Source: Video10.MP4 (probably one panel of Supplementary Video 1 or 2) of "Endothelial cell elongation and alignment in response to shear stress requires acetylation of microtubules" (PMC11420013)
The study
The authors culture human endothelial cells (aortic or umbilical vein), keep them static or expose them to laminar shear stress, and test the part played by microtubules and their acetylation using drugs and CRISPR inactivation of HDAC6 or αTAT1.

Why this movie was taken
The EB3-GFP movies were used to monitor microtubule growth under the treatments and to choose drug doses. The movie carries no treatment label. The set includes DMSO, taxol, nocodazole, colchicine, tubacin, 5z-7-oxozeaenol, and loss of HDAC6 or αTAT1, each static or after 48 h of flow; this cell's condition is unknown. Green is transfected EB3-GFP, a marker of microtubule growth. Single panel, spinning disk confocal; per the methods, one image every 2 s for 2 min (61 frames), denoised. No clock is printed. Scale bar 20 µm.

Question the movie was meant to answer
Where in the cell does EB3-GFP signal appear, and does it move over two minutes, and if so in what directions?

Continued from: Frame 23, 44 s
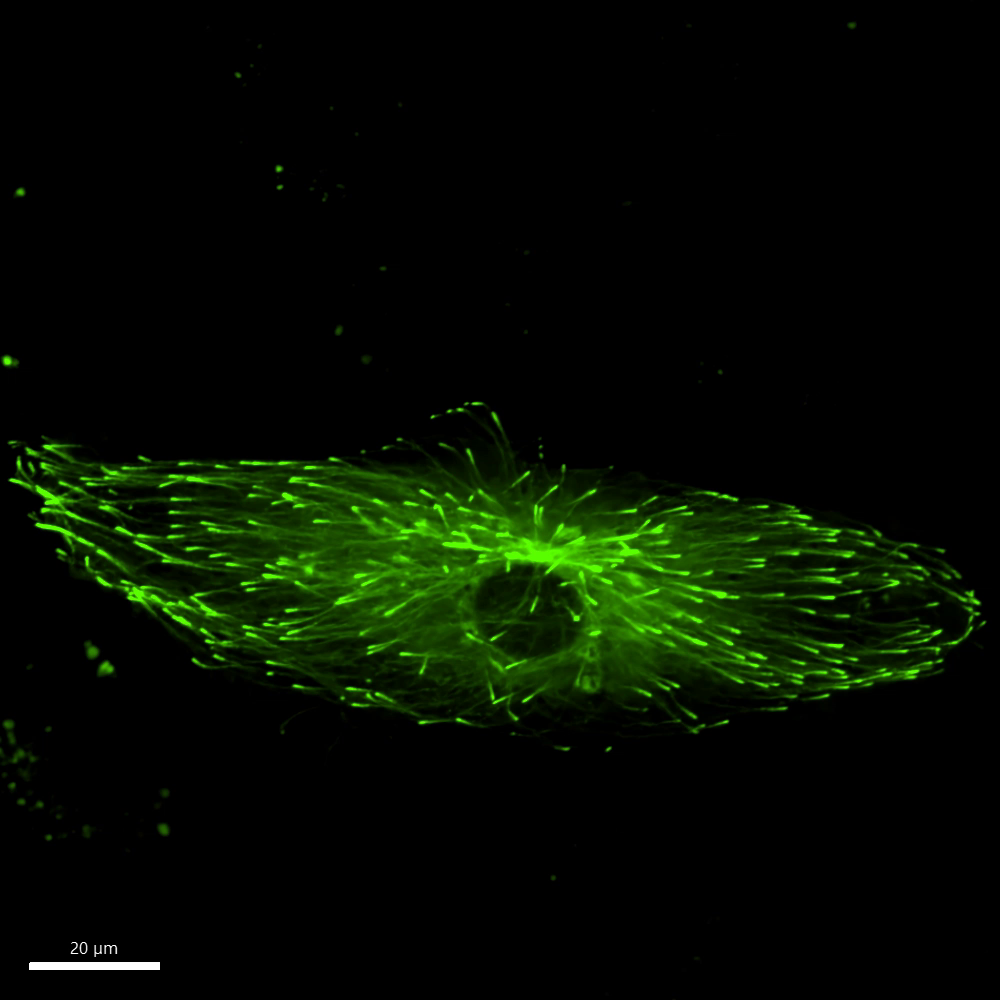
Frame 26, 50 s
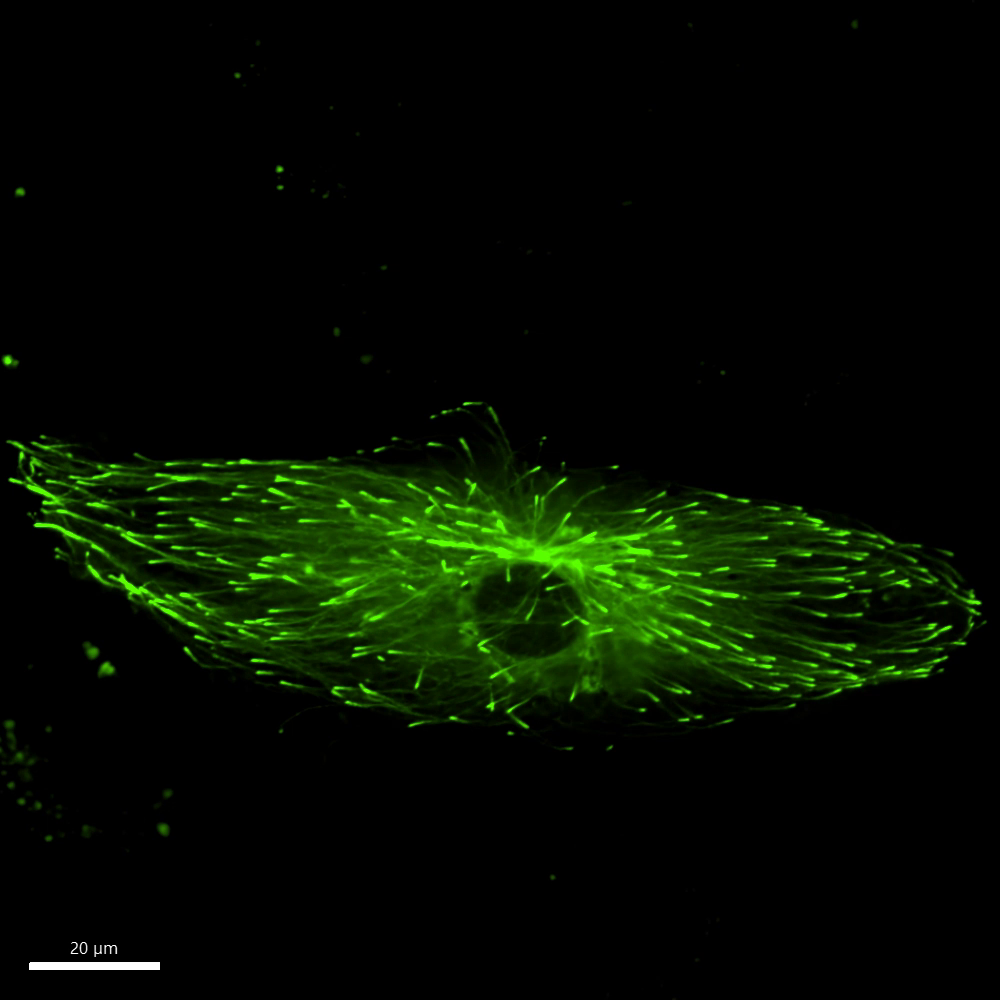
The microtubules keep growing outward, and the margin now visibly steers one of them. On the lower flank, an EB3-GFP comet reaching the edge turns and follows it toward the tapered end, covering about 1.5–2 µm in 6 s. Its plus end therefore keeps adding tubulin while the filament bends, probably because the cortex or neighbouring microtubules guide it.

In the small protrusion, the later comet advances only about 1–1.5 µm into the arc, and the spot farthest along barely moves. Ends can thus share a route but slow there, perhaps under growing resistance.

The thick comets leaving the focus move another 2 µm or so. A short comet appears over the nuclear shadow beside the focus, while the earlier one there advances about 1 µm, adding support for a route above or beneath the nucleus.

The isolated filament again shows a faint tip spot without retracting, so weak EB3 rebinding or refocusing is possible, and the 44 s preference for a complete pause was too firm.

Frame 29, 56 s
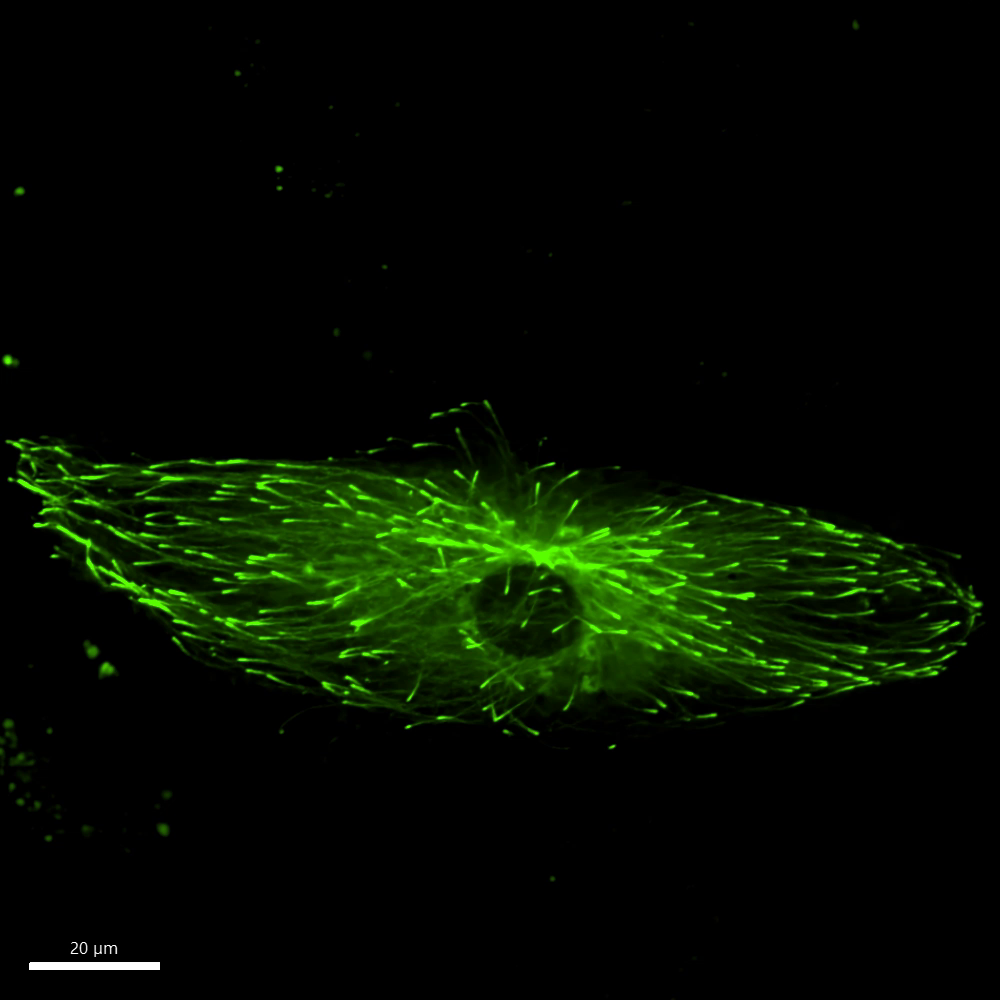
The microtubules continue to grow outward, and several now cross the nuclear region. The short EB3-GFP comet that appeared over the nuclear shadow at 50 s has moved away from the focus, and additional comets lie over the shadow. At least one of these runs across the nucleus instead of away from the focus, so this region probably holds microtubules arriving from the sides as well as from the centre, above or beneath the nucleus.

In the small protrusion, growth along the arc is slow: one comet moves about 1 µm up to the bend, another about 1 µm along the arc, and the foremost spot hardly moves yet keeps EB3. A comet growing along the base of the protrusion covers more than 2 µm in the same time, so the slowing belongs to the curved outer route and not to the whole area. On the lower flank, a comet still follows the edge toward the tapered end, by about 2 µm.

At the margin below the nucleus, one of two neighbouring comets loses its signal while the other stays bright but nearly stationary. Contact thus probably leads to different outcomes for individual ends; defocus could also remove the first. The isolated filament has not retracted.

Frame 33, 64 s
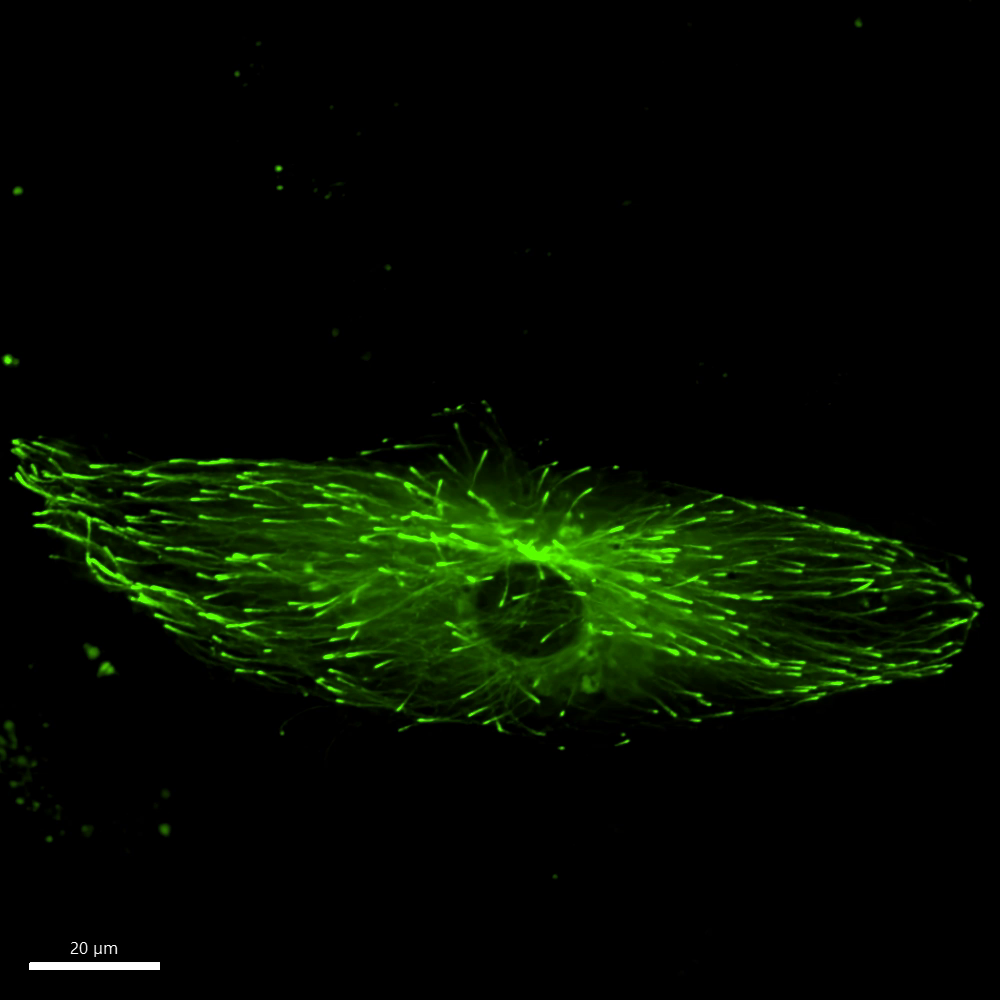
The microtubules keep growing outward, but ends in the same part of the cell now have different fates. From beside the focus, one plus end grows about 3 µm toward the small protrusion in 8 s (about 0.4 µm/s). In the arc ahead of it, most EB3-GFP comets shrink to separate spots with little advance. Growth there is probably stalling as ends push against the curved edge, although loss of focus could contribute. Because supply from the focus continues, the slowing looks local.

Not every end keeps to the long axis. Near one tapered end, a comet that met the lower edge grows about 3.5 µm straight across the arm, over the microtubules running along it. The edge therefore probably redirects some ends away from the cell tip without stopping them.

At the margin below the nucleus, the bright comet that had seemed nearly stationary now shifts about 2 µm along the edge. If it is the same end, its stall was temporary, and it kept its growing cap and turned rather than undergoing catastrophe.

Over the nuclear shadow, more comets and fine filaments show, some moving away from the focus and some across it. The isolated filament keeps a faint tip spot and still has not retracted.

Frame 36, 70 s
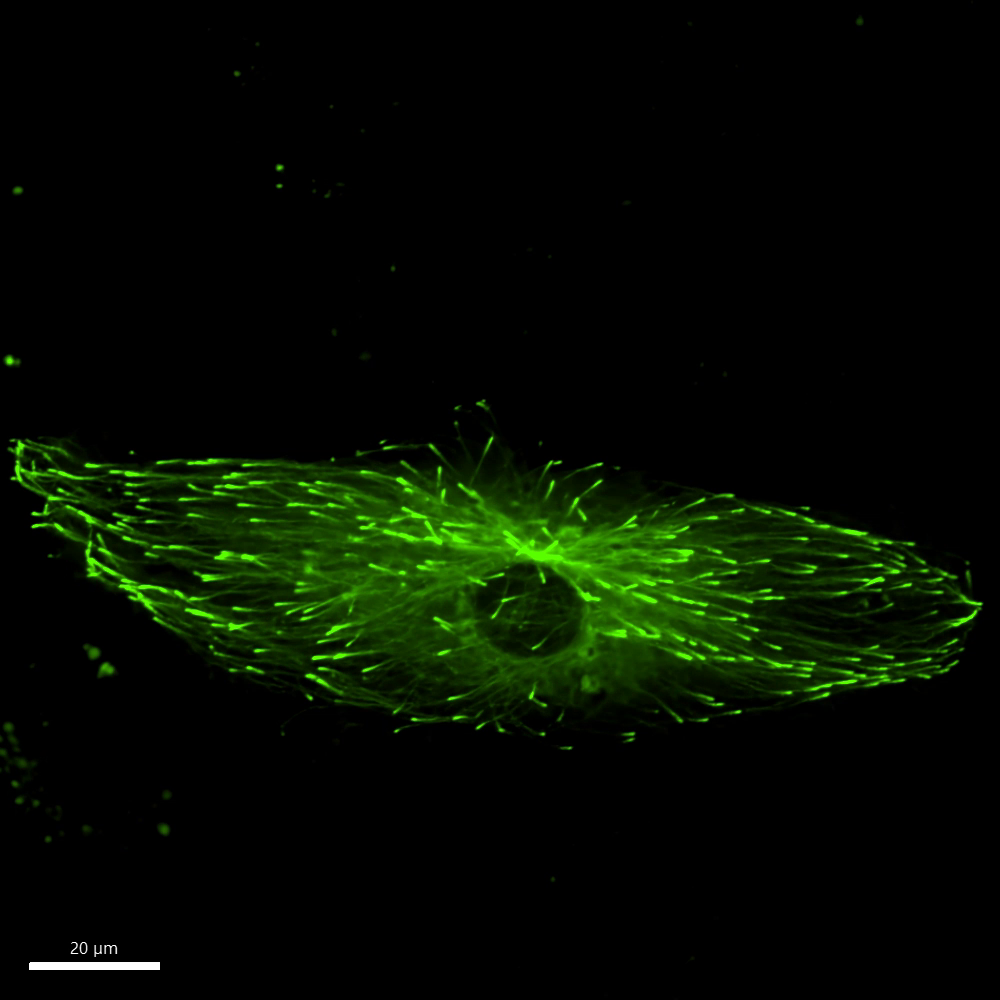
The microtubules keep growing outward, and the small protrusion now holds ends at different stages of growth. A trailing EB3-GFP comet advances about 2 µm toward it (0.35 µm/s), and another rounds the top of the bend by about 2 µm. By contrast, one end beside the arc stays in place and dims, and the farthest spot in the arc disappears. Since EB3 comets usually shorten as growth slows, these last ends are probably stalling at the curved edge; catastrophe or defocus remains possible. The bend itself does not block growth.

Over the nuclear shadow, two comets move about 2 µm away from the focus, and a short one stands just below it. This fits direct growth from the centre above or beneath the nucleus. Two others enter from the opposite side and grow slowly across, so not all nuclear comets come straight from the focus.

At the margin below the nucleus, a second comet now lies parallel to the one that shifted along the edge, so ends may be guided by the same cortex. At the cell's blunter end, EB3-GFP forms a line across the long axis, suggesting that some plus ends turn along the terminal edge. The isolated filament's tip dims again without clear retraction.

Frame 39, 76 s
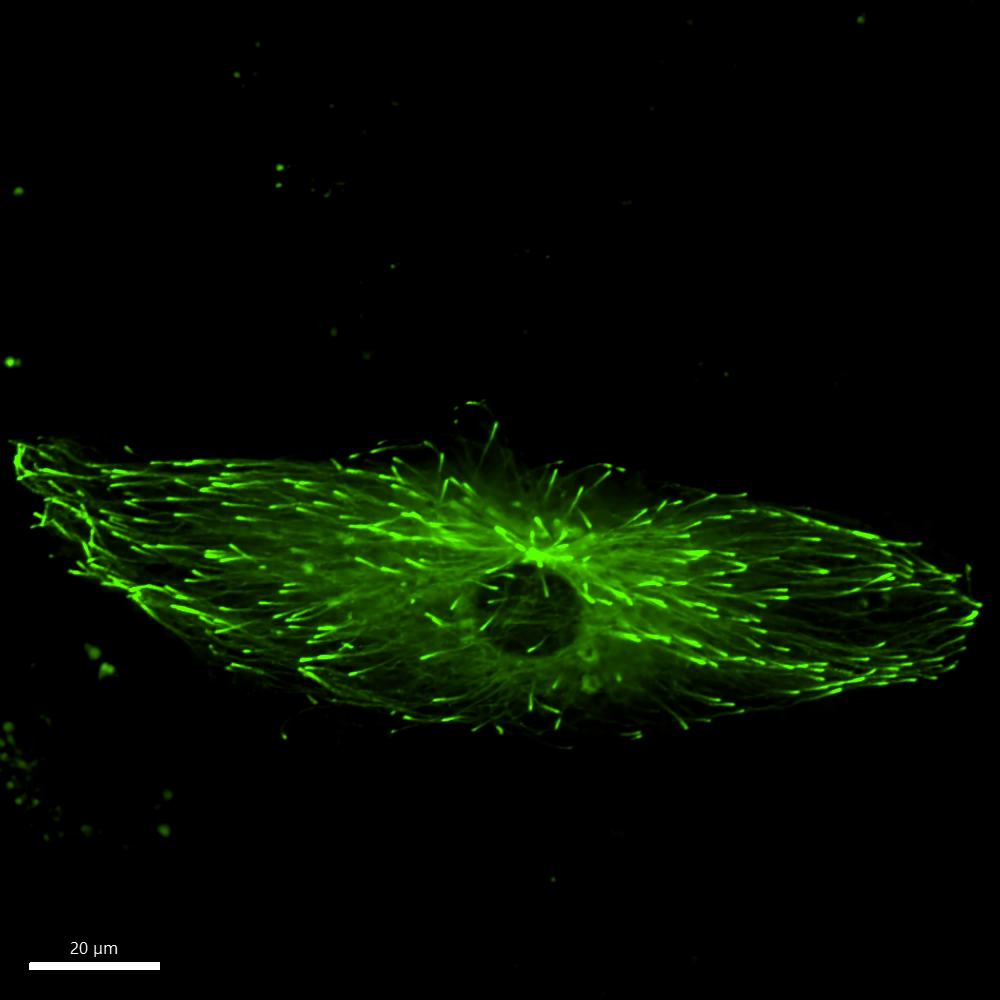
The microtubules keep growing outward, including at margins where other ends have stalled. In the small protrusion, the EB3-GFP comet that rounded the top of the bend lengthens into a streak and moves about 1.5 µm farther around the arc, so the curved route is still usable. The trailing comet advances about 2.4 µm behind it, heading more straight outward than into the bend. The isolated filament's tip also brightens into a clear spot over the last few seconds, with at most about 0.5 µm of advance. GTP-tubulin has probably begun adding to this paused end again, although refocusing could contribute.

On the opposite flank from that filament, a comet reaching the edge near the focus turns along it, covering about 2.5–3 µm, which again fits guidance by the cortex. Beside the focus, several short comets now point toward the nearest edge, as expected if launches continue. At least one pause at the margin therefore appears reversible, while the centre keeps supplying growing ends.

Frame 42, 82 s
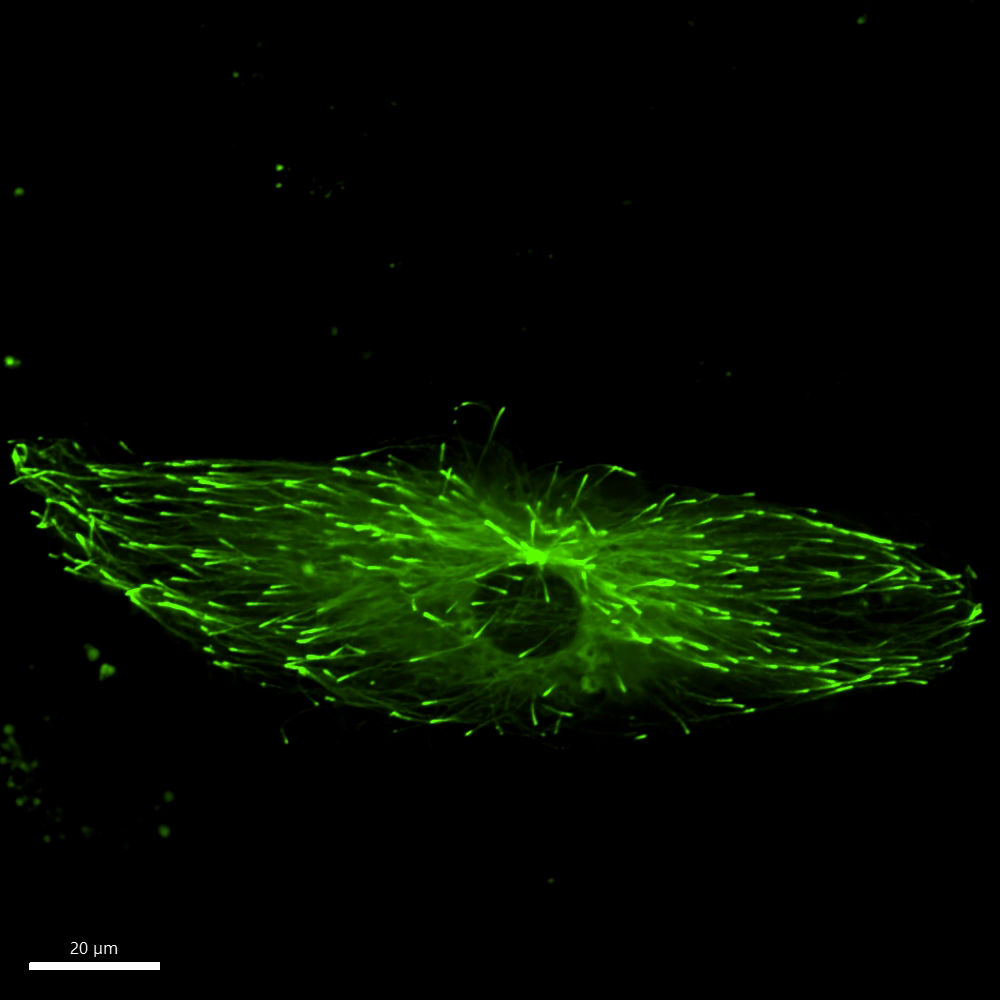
The microtubules keep growing outward, and the isolated filament at the margin below the nucleus has now clearly resumed growth. Its EB3-GFP tip lengthens into a short comet and advances about 0.6–0.8 µm in 6 s, roughly 0.1 µm/s. This supports the restart suspected at 76 s over refocusing alone; the slow speed fits continued resistance at the edge.

In the small protrusion, the front streak slows to about 0.8 µm around the arc. The trailing comet does not follow it into the bend: it grows about 2.5 µm straight outward (0.42 µm/s) and stands level with the top of the arc, so ends entering the protrusion can take different routes. The two small spots farthest ahead stay put.

Over the nuclear shadow, one comet runs more than 2 µm away from the focus, while two others move about 1.3–1.6 µm across the nucleus from the opposite side, so this region is crossed in several directions. A thick streak now projects from the focus toward the blunter end, probably several ends leaving side by side. On that side's upper edge, one comet follows the margin for about 2.5 µm while its neighbour dims nearly in place, again showing independent fates.

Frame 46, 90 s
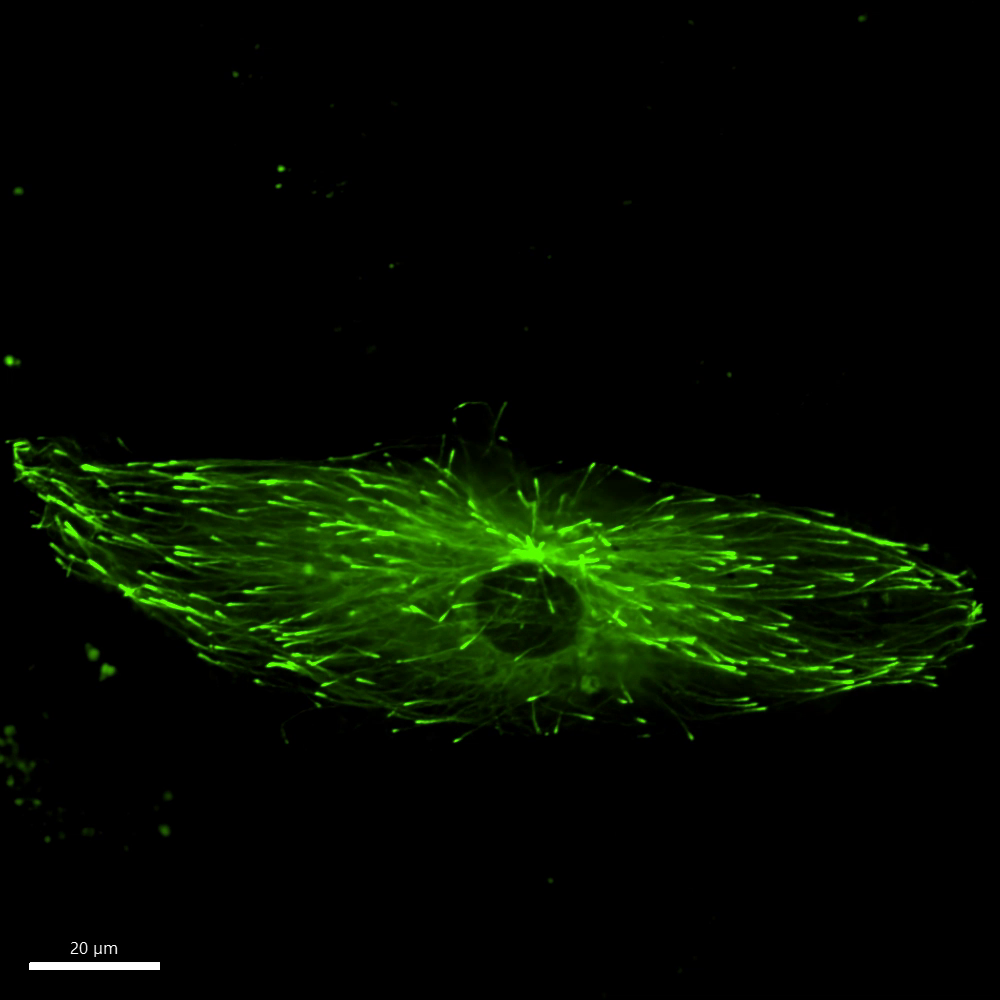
The microtubules keep growing outward from a well-supplied centre, but the growth that resumed at the isolated filament does not last. After 82 s its EB3-GFP tip weakens over several seconds, with no clear further advance and no retraction. This fits a second pause under resistance better than catastrophe, though defocus could add to the dimming; the filament apparently switches between brief growth and pause.

The small protrusion behaves similarly: the comet growing straight outward advances only about 1 µm, then thins and dims on reaching the same outer limit as the top of the arc, while a small new spot appears behind it. Cortical load at that boundary probably slows successive ends.

Around the focus, many short comets now splay in several directions, as continued launching would give; random overlap is enough to explain their number. One comet heading from the focus toward the nearest edge covers about 3.4 µm in 8 s (0.42 µm/s). Flank comets still advance about 2.5–3 µm, so slowing remains confined to the margin.

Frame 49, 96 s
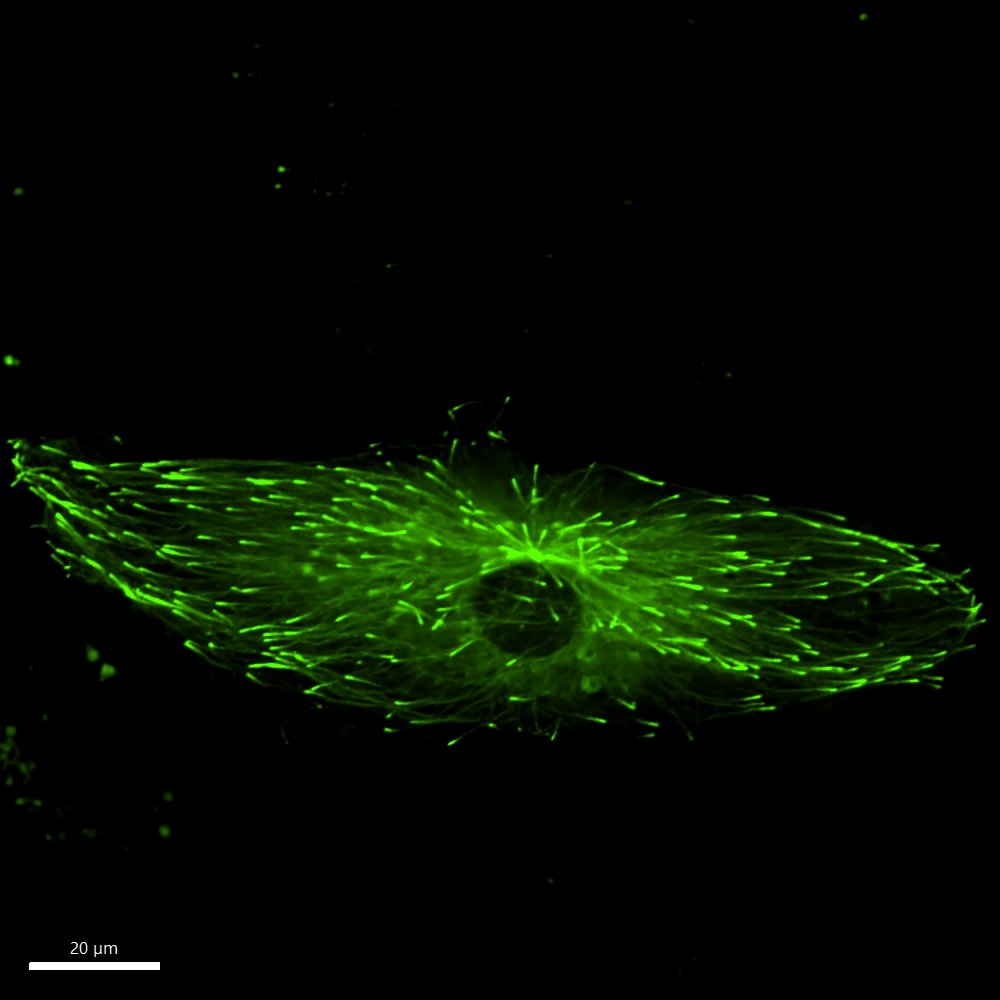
The microtubules keep growing outward, with the comets that crowded the focus at 90 s now dispersing into the cell. Two comets above the focus advance about 2 µm toward the nearest edge, and those on the other sides spread into a looser fan. Beside the nucleus, comets with different headings converge and seem to cross without visibly stopping, so these ends probably pass at slightly different heights, since direct collision can stall or deflect a plus end.

In the small protrusion, the leading streak creeps about 1 µm down the far arm of the arc, and the end growing outward on the other side advances less than 1 µm. The spot that appeared behind it at 90 s brightens, turns sideways and grows about 1.6 µm across the base of the protrusion (0.27 µm/s). It was deflected, then, but is not stalled, and it takes a shorter path than the outer arc.

On the margin below the nucleus, a previously bright EB3-GFP tip fades in place while a neighbour moves about 2 µm along the edge. The isolated filament still has not retracted. Flank comets keep covering roughly 2–2.5 µm, so growth losses remain local.

